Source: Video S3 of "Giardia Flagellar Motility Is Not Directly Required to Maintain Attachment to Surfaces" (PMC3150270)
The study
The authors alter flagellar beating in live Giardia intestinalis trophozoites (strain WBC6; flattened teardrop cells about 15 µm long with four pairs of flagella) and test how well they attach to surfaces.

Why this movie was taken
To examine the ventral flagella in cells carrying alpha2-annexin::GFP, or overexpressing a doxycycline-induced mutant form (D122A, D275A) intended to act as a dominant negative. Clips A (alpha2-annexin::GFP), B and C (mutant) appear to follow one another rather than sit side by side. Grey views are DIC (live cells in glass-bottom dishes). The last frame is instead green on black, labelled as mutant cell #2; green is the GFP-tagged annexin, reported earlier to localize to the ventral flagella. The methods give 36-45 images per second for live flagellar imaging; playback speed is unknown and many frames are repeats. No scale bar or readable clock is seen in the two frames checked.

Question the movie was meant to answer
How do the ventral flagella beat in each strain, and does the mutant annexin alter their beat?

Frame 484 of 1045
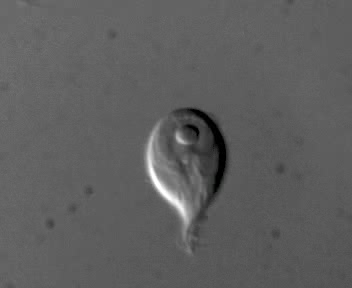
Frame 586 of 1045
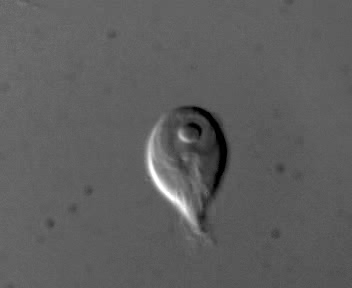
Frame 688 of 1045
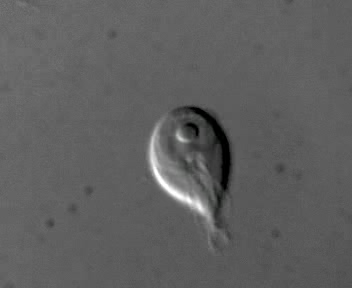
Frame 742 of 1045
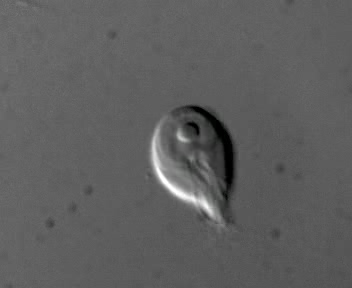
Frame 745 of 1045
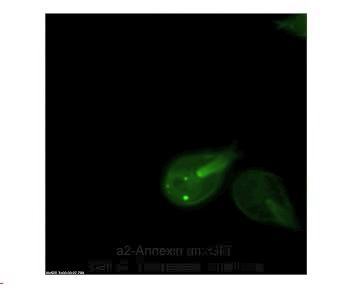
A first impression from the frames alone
A tail swing that looks foreshortened coincides with a partly reversible forward shift of the disc. Near frame 571 the tail returns almost to the midline. It looks blunter and shorter than in neighbouring views, with flagella splayed as a frayed tuft, and the rim and bare area sit slightly further forward. By frame 586 the tail is pointed and bent again, and the anterior has partly settled back, while background particles stay fixed. An earlier straightening near frame 484 leaves a narrow, extended tail and causes no comparable advance, so returning to the midline is not enough on its own. Inference: the frame 571 stroke may include an out-of-plane (dorsoventral) flick that loads the attached region elastically. That would differ from the earlier forward steps, which persisted. The shortening could instead be defocus or blur.

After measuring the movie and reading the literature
Attached Giardia nudges forward and partly slips back
One Giardia cell on glass inches forward and partly slips back around frame 571 while its tail looks shorter, but of three such nudges in the clip only this one comes with clear shortening, so the proposed "elastic loading by a tail flick" is not supported, although a looser link between tail lifting and forward steps stays open.

The tests that would settle the cause, a side view, a focal series or a disc contact signal on this cell, cannot be run. One test that could be run partly went against my reading, and is given below.

A Giardia trophozoite holds glass with its ventral disc while its tail stays free. The first reader proposed that near frame 571 an out-of-plane tail flick pushed the disc forward and stored elastic strain.

What is seen, in one cell: against five fixed spots (median SD about 0.07 px) the disc advances 1.50 px at 547-555 and 1.45 px at 563-571, then slips back 0.93 px by 587, keeping about 2 px. Rim and bare area move together. The advances avoid the suspected keyframes; the recoil crosses one. At 571 the tail measures 6-10 % shorter than its flanks. That is a contrast measure, so lifting, defocus and blur look alike.

Does recoil need the shortening? Three overshoots occur in the clip, and clear shortening accompanies one of three. At 369 the cell recoils 1.19 px with no shortening against its flanks and with the tail swinging away from the midline; 715 is mixed. Hence the reader's statement that earlier forward steps persisted is wrong for at least one. Of seven forward steps above 0.8 px, two carry clear shortening. Leaving out the event, forward excess goes with a longer tail at two of three thresholds.

Asked the other way round, the answer is less comfortable. Both strict shortening episodes (173-185 and 559-575) fall on forward motion, and four of four do at one looser setting. Single-threshold definitions show nothing, and twelve definitions were tried without correction. So the tail is not required for a step, yet it may take part in some. One of those two strict episodes kept its advance, with no recoil, which does not favour an elastic store.

My commitment is irregular creep with occasional slip-back (about 55 %). Tail-assisted steps without elasticity (18 %) and disc tilting (14 %) remain open; the elastic flick gets 7 %. Force, height, contact and cause are untested, and nothing is claimed beyond this cell. The other movies gave no clean repeat but were a weak test.

The source paper does not report this in the passages read. Its Figure 3 shows beat amplitude and contacts, Figure 1 contact stages and Figure 4 resistance to force. It leaves the role of lateral and dorsal tail movement in detachment untested. The nearest opened paper, PMC8986099, shows attached cells sliding under flow and discs flexing. What is left as new is a small description in one cell. Interest is low.

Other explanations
1. Tail lifting or shortening assists some forward steps, with no elastic store (about 18 %). For: 2 of 2 strict shortening episodes and 4 of 4 at one looser setting coincide with advance. Against: 5 of 7 steps lack clear shortening; looser definitions lose significance; whole-clip correlation of length with forward velocity r -0.19 to -0.21, p 0.12-0.17.
2. The reader's version: a dorsal flick elastically loads the disc, which then springs back (about 7 %). For: 571, where the shortest tail, furthest-forward disc and recovery coincide. Against: recoil at 369 without shortening; the strict episode at 173-185 kept its advance with no recoil; 1 of 3 overshoots fits.
3. Disc or anterior tilt/doming that shifts DIC features (about 14 %). For: brief drop in disc fine detail near 571. Against: similar drops near 240, 285 and 340; rim and bare area move together; about 2 px is kept.
4. Drift or compression (about 3 % for the advance; the recoil's time course is less secure). Against: fixed spots, steps between suspected keyframes.
5. Mutant-specific behaviour (about 3 %). Untestable: 1 DIC mutant cell; the annexin::GFP clip also shifts (-6,-4 px) without a fixed reference.

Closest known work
Nearest opened: PMC8986099 (passages): attached Giardia slide under imposed flow, faster after DAAP1 depletion, and the disc overlap zone flexes during detachment. Same: attached cells can be displaced and the disc flexes. Differs: imposed flow, no tail measurement or recoil in the passages read. PMC9089883 (passages): skimming and flow-induced sliding. PMC3150270 (source): tail flexion, dorsal abduction and skimming discussed. PMC4931700, PMC6992383 (passages) and PMC2238710 (no match): nothing relevant. PMC3169155 and PMC3294447 could not be opened and are not evidence.
Left as new: only a description, in 1 cell, of pixel-scale forward steps without imposed flow, 3 with partial slip-back.

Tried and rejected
First particle boxes missed the spots, redone. Gradient-mask tail tip too noisy. Gradient-arc thresholds 40/25/15 saturated, 200/300 triggered at the tail base, 120 noisy. Radial contrast at three thresholds kept. My first wording, that the tail is uninvolved, was rejected after checks. My earlier remark that the first increment near 571 carries little shortening stands (step 541-561), but the one at 559-575 carries clear shortening. Twelve episode definitions were run and are all reported as a group. The other-movie detector used unscaled pixel thresholds, some boxes were off the disc and title stretches are frozen, so absence is weak. Contact state of this cell could not be tested.

